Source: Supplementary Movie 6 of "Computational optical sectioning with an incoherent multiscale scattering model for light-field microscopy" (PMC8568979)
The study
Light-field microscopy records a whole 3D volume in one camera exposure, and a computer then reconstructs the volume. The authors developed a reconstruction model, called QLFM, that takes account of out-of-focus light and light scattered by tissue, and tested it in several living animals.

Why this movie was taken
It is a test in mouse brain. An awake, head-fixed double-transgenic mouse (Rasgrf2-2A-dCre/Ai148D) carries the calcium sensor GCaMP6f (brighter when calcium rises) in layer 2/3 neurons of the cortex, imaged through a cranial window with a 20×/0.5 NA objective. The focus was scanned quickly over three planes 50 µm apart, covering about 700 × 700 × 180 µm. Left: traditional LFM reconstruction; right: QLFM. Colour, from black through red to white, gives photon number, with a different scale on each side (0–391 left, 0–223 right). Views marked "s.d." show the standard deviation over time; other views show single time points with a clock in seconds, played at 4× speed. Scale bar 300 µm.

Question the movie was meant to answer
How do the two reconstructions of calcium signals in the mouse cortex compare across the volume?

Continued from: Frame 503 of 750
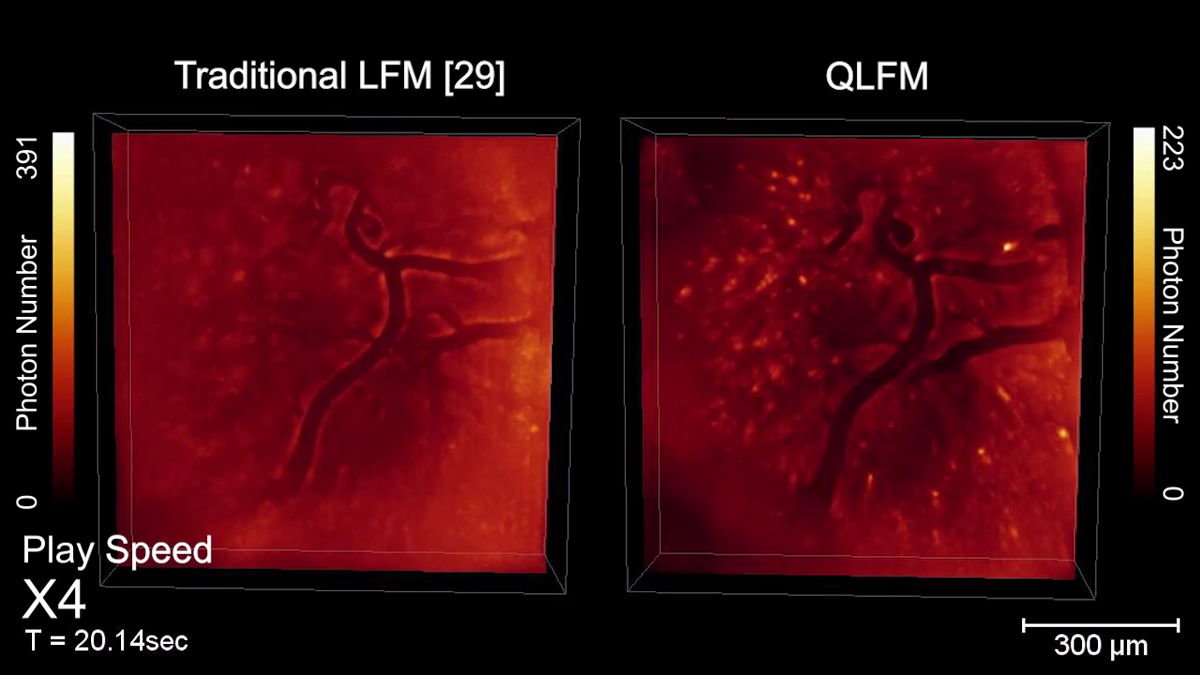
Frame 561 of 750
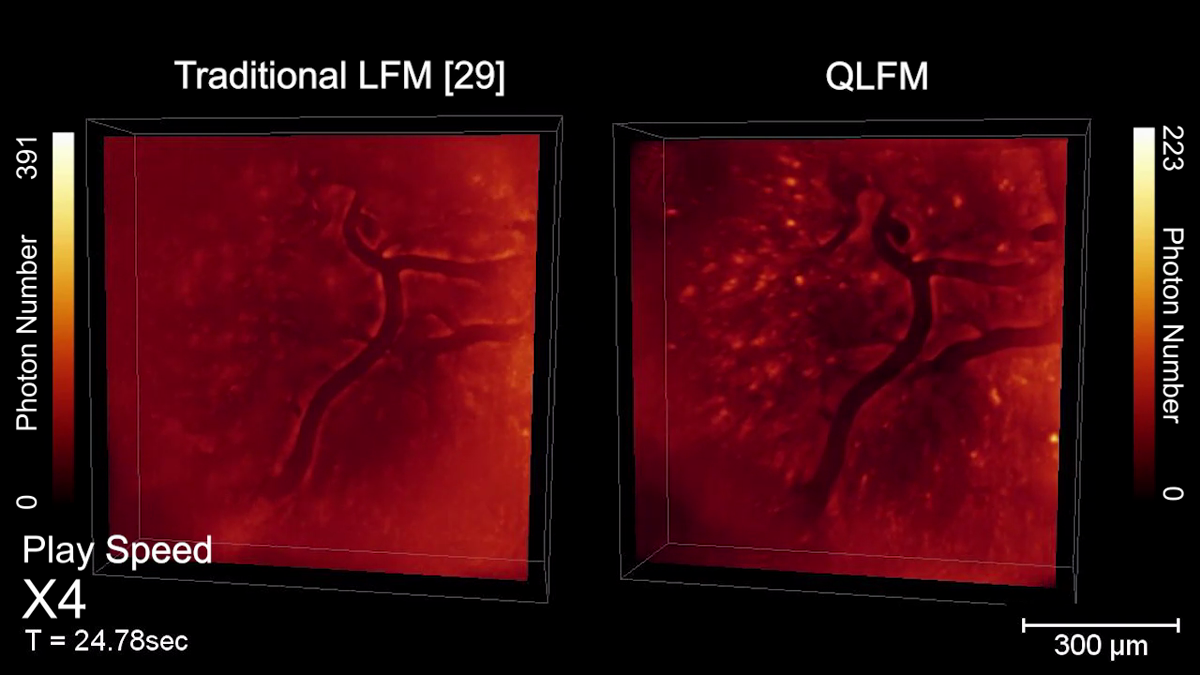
Layer 2/3 cells near the side-branch margin are briefly active together, then return to scattered firing. The cell beside the upper side branch fires two bursts, bright at 20.14 s, dim at 20.62 s and brighter still at 20.94 s in QLFM. Several cells below the lower branch flare at 20.62-20.94 s. Most of these have faded by 21.58 s, the upper-branch cell by 22.54 s. Cells on the trunk's opposite side mostly hold steady, arguing against a field-wide brightness change. Shared input is possible, but across the mapped sites cells overlap in time no more than their own firing rates predict, so chance is enough.

One margin cell stays visible through 24.78 s, peaking near 20.94 s, probably from repeated spiking or raised baseline calcium. Another below the lower branch flares only near 23.98 s; the traditional volume shows it as a diffuse glow. In the dim corner opposite, two neighbours light up at 20.94 s, then one at 23.18 s and the other at 24.78 s. Thus these neighbours need not fire together, and dim tissue still contains detectably active cells.

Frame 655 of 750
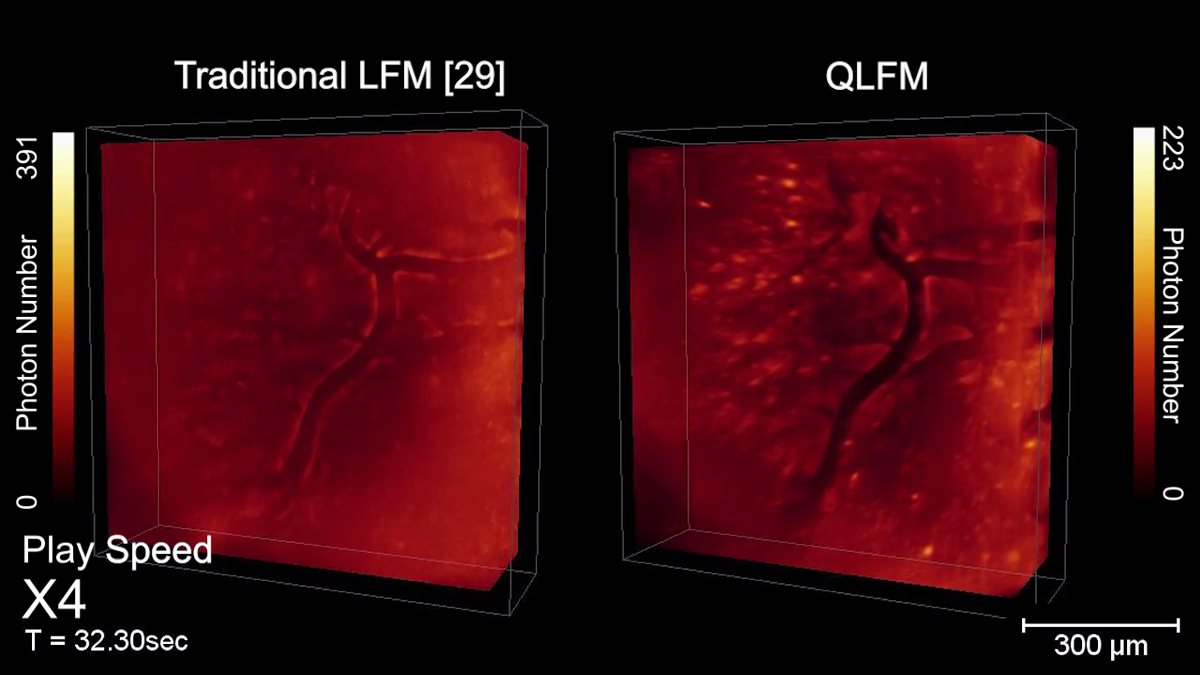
Layer 2/3 neurons now fire rarely, mostly one after another, yet single transients remain as strong as many earlier ones. In QLFM, a margin cell beyond the side branches, bright at 24.78 s, fades by 26.06 s. At 25.92 s a cell at the opposite margin flares and loses three-quarters of its signal in about half a second. The region below the side branches quietens, then a cell beneath the lower branch flares at 28.62 s, weakening by 29.90 s.

By then the cell beside the trunk's lower end, the one that fired for seconds at a time earlier, has risen about fourfold within half a second after nearly nine quiet seconds. It is faint again by 31.02 s and flares once more near 31.5 s. Rising from a weak baseline at a fixed site points to bursts of spikes, with more calcium bound to GCaMP6f, rather than high sensor level; it also shows that a cell which fell silent could still respond with nearly its earlier brightness.

A margin cell bright at 29.90 s peaks at 31.02 s and fades by 32.30 s, probably after longer or repeated firing. The sequence could reflect local signalling, but chance is as likely.

The lower side branch loses its outline in both reconstructions as the view turns, probably behind glowing tissue, so this is not evidence of constriction.

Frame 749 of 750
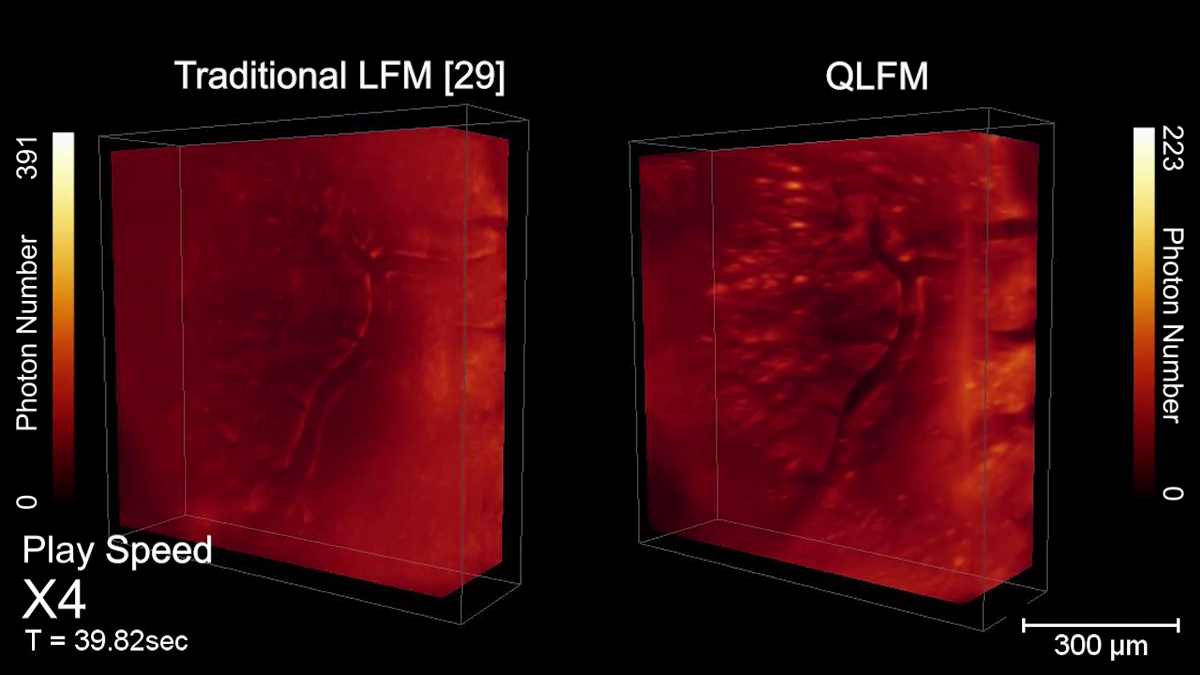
Layer 2/3 activity ends at its lowest level: fewer than five mapped sites are strongly bright at any moment, against about twenty in the first eight seconds. Brief episodes continue. In QLFM, the bright cell near the lower edge at 32.30 s fades by 33.58 s. Below the lower side branch, one cell flares near 33.1 s and a close neighbour about half a second later, both subsiding by 34.70 s; this staggering fits separate bursts as well as shared input. At 34.70 s the opposite-margin cell that flared at 25.92 s produces the strongest flash of this stretch, rising from near baseline in about 0.3 s and gone by 35.98 s, as expected of a strong spike burst followed by calcium clearance. Another cell below the lower branch then peaks at 35.98 s, and a margin cell at 38.54 s. The traditional volume registers the 34.70 s flash only as a faint spot.

Strong late transients argue against severe bleaching. Steadily visible cells and the traditional background do dim by roughly a third, which may be bleaching or falling resting calcium, but that is too little to explain an almost eightfold drop in transients. Most of the decline is therefore probably reduced firing.

Turning exposes dark bands at the side-branch margin. They begin at the far face, where the vessels lie, and fade as they cross much of the depth, so they are probably vessels plus their shadows or depth blur. The brightening strip beside them probably reflects a longer line of sight through tissue, not rising activity.

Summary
Layer 2/3 neurons report spiking here through GCaMP6f: calcium enters during spikes, the sensor brightens, and the signal fades as calcium is cleared. The opening views (frames 1–249) summarise fluctuation over time, showing about 110 compact sites in QLFM, probably cell bodies; changes between those views came from rotation. From frame 251, single moments run from 0 to 39.82 s. The recording starts in a very active spell, with roughly half of the mapped sites strongly bright at some time in each of the first few two-second stretches, and activity then declines: transients fall almost eightfold between the first and last eight seconds. The summary keeps its sites equally bright through the same turn, so the viewing angle does not explain this. A typical transient lasts about 0.4 s at half height. One cell near the trunk's lower end fires for seconds at a time early on, goes quiet, and bursts again near 29.9 s; a margin cell flashes alone at 34.70 s. Background and steadily visible cells dim by about a third, which may be bleaching but is too little to explain the fall in transients. A branching vessel, dark because blood lacks sensor and absorbs light, lies near the volume's far face, roughly 50 µm beyond most active sites, and shows no clear change in calibre.

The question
The movie answers largely. In the summary (frames 1 and 227), QLFM separates compact active sites from a dark background, while traditional LFM shows haze and prominent vessel edges. At single moments, nearly all of the stronger QLFM transients also appear in the traditional volume, but faintly: a typical flare stands 1.6 times its local background in QLFM and 0.3 times in the traditional volume, a comparison that does not depend on the unequal brightness scales. The flares at 20.14 and 34.70 s are examples. So the traditional volume loses contrast more than it loses events. QLFM still stretches sites along depth, about 30 µm against 12 µm across. Sites were chosen from the QLFM summary, which favours QLFM, and without independent imaging or spike recordings the movie cannot establish which sites are true or missed.

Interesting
First, why does activity collapse over 40 s? Reduced firing is the likeliest main cause (moderate confidence), since late transients remain strong. Arousal is one candidate, and its effect on baseline activity differs in sign between cortical areas and over time (PMC5883328); the mouse seeing the excitation light come on is another. Recording pupil, running and whisking, and keeping the light on before recording starts, would separate these.

Second, cells below the lower side branch sometimes flare within a second of each other, near 20.9 and 33.5 s, but overlap among the mapped sites is no greater than in time-shifted data. Chance is therefore enough (moderate confidence); longer recordings could reveal weaker coupling.

Third, a dim zone much wider than the vessel trunk returns about 60% of the light of tissue further away. Shadowing probably contributes, since dark bands run inward from the vessels' face at the margin (frame 749), but a vessel about 25–30 µm wide should pass most of the light, so sparse sensor expression may matter as much; confidence is low. Two-photon imaging with a vessel dye, then histology, would separate these.

